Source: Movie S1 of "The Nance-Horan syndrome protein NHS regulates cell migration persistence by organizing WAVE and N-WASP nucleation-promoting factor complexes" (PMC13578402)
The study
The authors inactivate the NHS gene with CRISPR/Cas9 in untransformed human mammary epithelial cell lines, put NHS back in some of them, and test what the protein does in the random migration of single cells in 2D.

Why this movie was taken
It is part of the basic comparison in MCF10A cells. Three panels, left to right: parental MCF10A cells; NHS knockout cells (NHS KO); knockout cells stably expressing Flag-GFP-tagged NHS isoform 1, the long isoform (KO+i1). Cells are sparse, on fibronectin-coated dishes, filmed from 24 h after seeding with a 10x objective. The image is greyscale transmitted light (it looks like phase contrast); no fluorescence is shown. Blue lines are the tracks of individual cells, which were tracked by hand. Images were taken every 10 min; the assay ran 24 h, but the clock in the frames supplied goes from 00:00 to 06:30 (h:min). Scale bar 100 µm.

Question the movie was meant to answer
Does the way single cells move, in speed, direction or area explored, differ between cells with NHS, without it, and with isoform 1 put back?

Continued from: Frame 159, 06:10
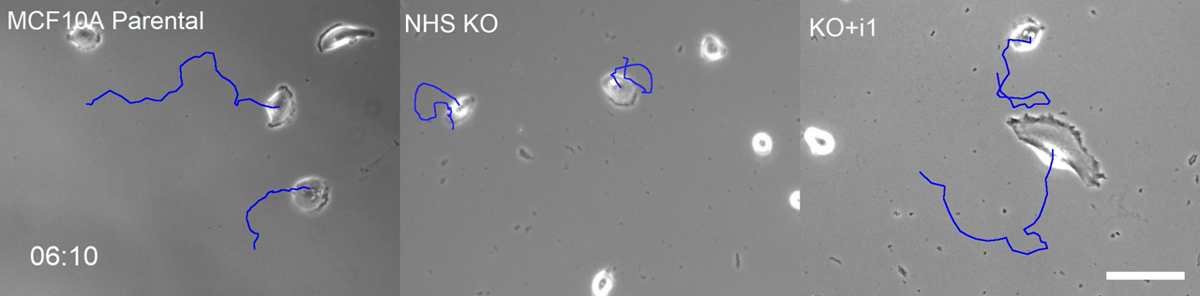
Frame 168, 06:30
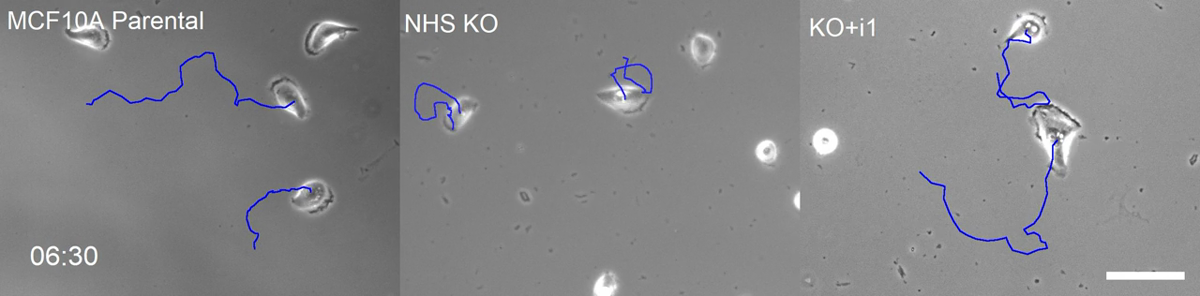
The lower isoform 1-rescued cell is taking its overextended front apart. Both flanks draw in by about 25–35 µm within 10 min, shortening the cell from about 140 to 95 µm while the body advances only 5 µm, so sideways spreading gave no lasting gain. One corner then retracts further, and a blunt process reaches out behind the body, slightly beyond the previous rear, so it is probably a new protrusion rather than only a stretched tail. The body still moves forward at about 1 µm/min. The untracked rescued cell stays round and bright for 20 min, which makes mitosis more likely but unproven.

The upper parental cell advances at 0.9, then 1.4 µm/min as its crescent tilts and one end tapers, probably starting another turn. The lower one extends its ruffled edge without moving its body.

One NHS knockout cell widens into a pointed crescent of about 65 µm, yet slows from 1.1 to 0.4 µm/min; the other creeps. An untracked knockout cell flattens, while other untracked knockout cells stay rounded.

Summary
Each mammary cell builds a lamellipodium, grips fibronectin and pulls in its rear; branched actin and myosin are presumed drivers. A cell turns when its front shifts around its edge.

The upper parental cell withdrew its tail by 01:30, then travelled behind a fanning front, with turns around 04:10 and 05:10. The lower one often ruffled without travelling.

Both tracked NHS knockout cells formed crescents but stalled, turned sharply and looped (03:40–05:10). One untracked knockout cell, already round at the start, became two lobes by 02:50 and had separated by 04:50.

The lower isoform 1-rescued cell glided broadside from 00:20 and turned smoothly at 01:30. Two opposed fronts then stretched it to about 175 µm at 04:10. One front collapsed at 04:50, and tail release drove the body forward until 05:30. It re-spread, then partly dismantled its front by 06:30. Its compact companion looped back close to its start by 04:10, then moved away.

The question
Partly. Explored area differs most: by 06:30 knockout cells lie about 20–55 µm from their starts, parental cells 105–270 µm and rescued cells 65–185 µm. The 03:40, 05:10 and 06:30 tracks show knockout paths curling within a small area. Mean speeds overlap, roughly 0.5 µm/min for knockout, 0.4–0.95 for parental and 0.8–1.0 for rescued cells. Displacement divided by path length is about 0.7 for parental, 0.1–0.3 for knockout and 0.2–0.5 for rescued cells, so directionality seems reduced without NHS and incompletely restored. The HME1 pair (Movie S2) points the same way: tracks span about 65–80 µm in two parental cells and 12–42 µm in two knockout cells. Losing the relatives NHSL1 or NHSL3 instead makes cells more persistent (PMC8478917, PMC11696792), so NHS may act differently. Two tracked cells per panel and 6.5 h cannot establish a genotype effect.

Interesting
1. Tail release moves the body faster than the front advances (rescued, 05:10–05:30; parental, 05:50). Stored tension may supply bursts of speed. I am fairly confident of the pattern, not the mechanism. Test with traction microscopy and low-dose blebbistatin.

2. The lower rescued cell reaches 175 µm with two fronts, whereas its tracked companion stays about as small as the tracked parental and knockout cells. One knockout cell reaches about 80 µm (05:30), and an HME1 knockout cell spreads to about 120 µm while covering little ground, so poor spreading does not explain confinement. Isoform 1, perhaps above its normal level, may enlarge lamellipodia in some cells. Low confidence: one cell. Relate Flag-GFP intensity to spread area and front lifetime, and image NHS with Arp2/3 at the edge.

3. The knockout daughters took about two hours to part and had not respread about 80 min later (06:10), although one lobe partly flattened while still joined. NHS might aid late cytokinesis, post-mitotic spreading or adhesion. Low confidence: other knockout cells flattened, a rescued cell also rounded up (06:10), and no control division was seen. Time furrowing, separation and respreading in all three lines, with a DNA marker, and stain focal adhesions.

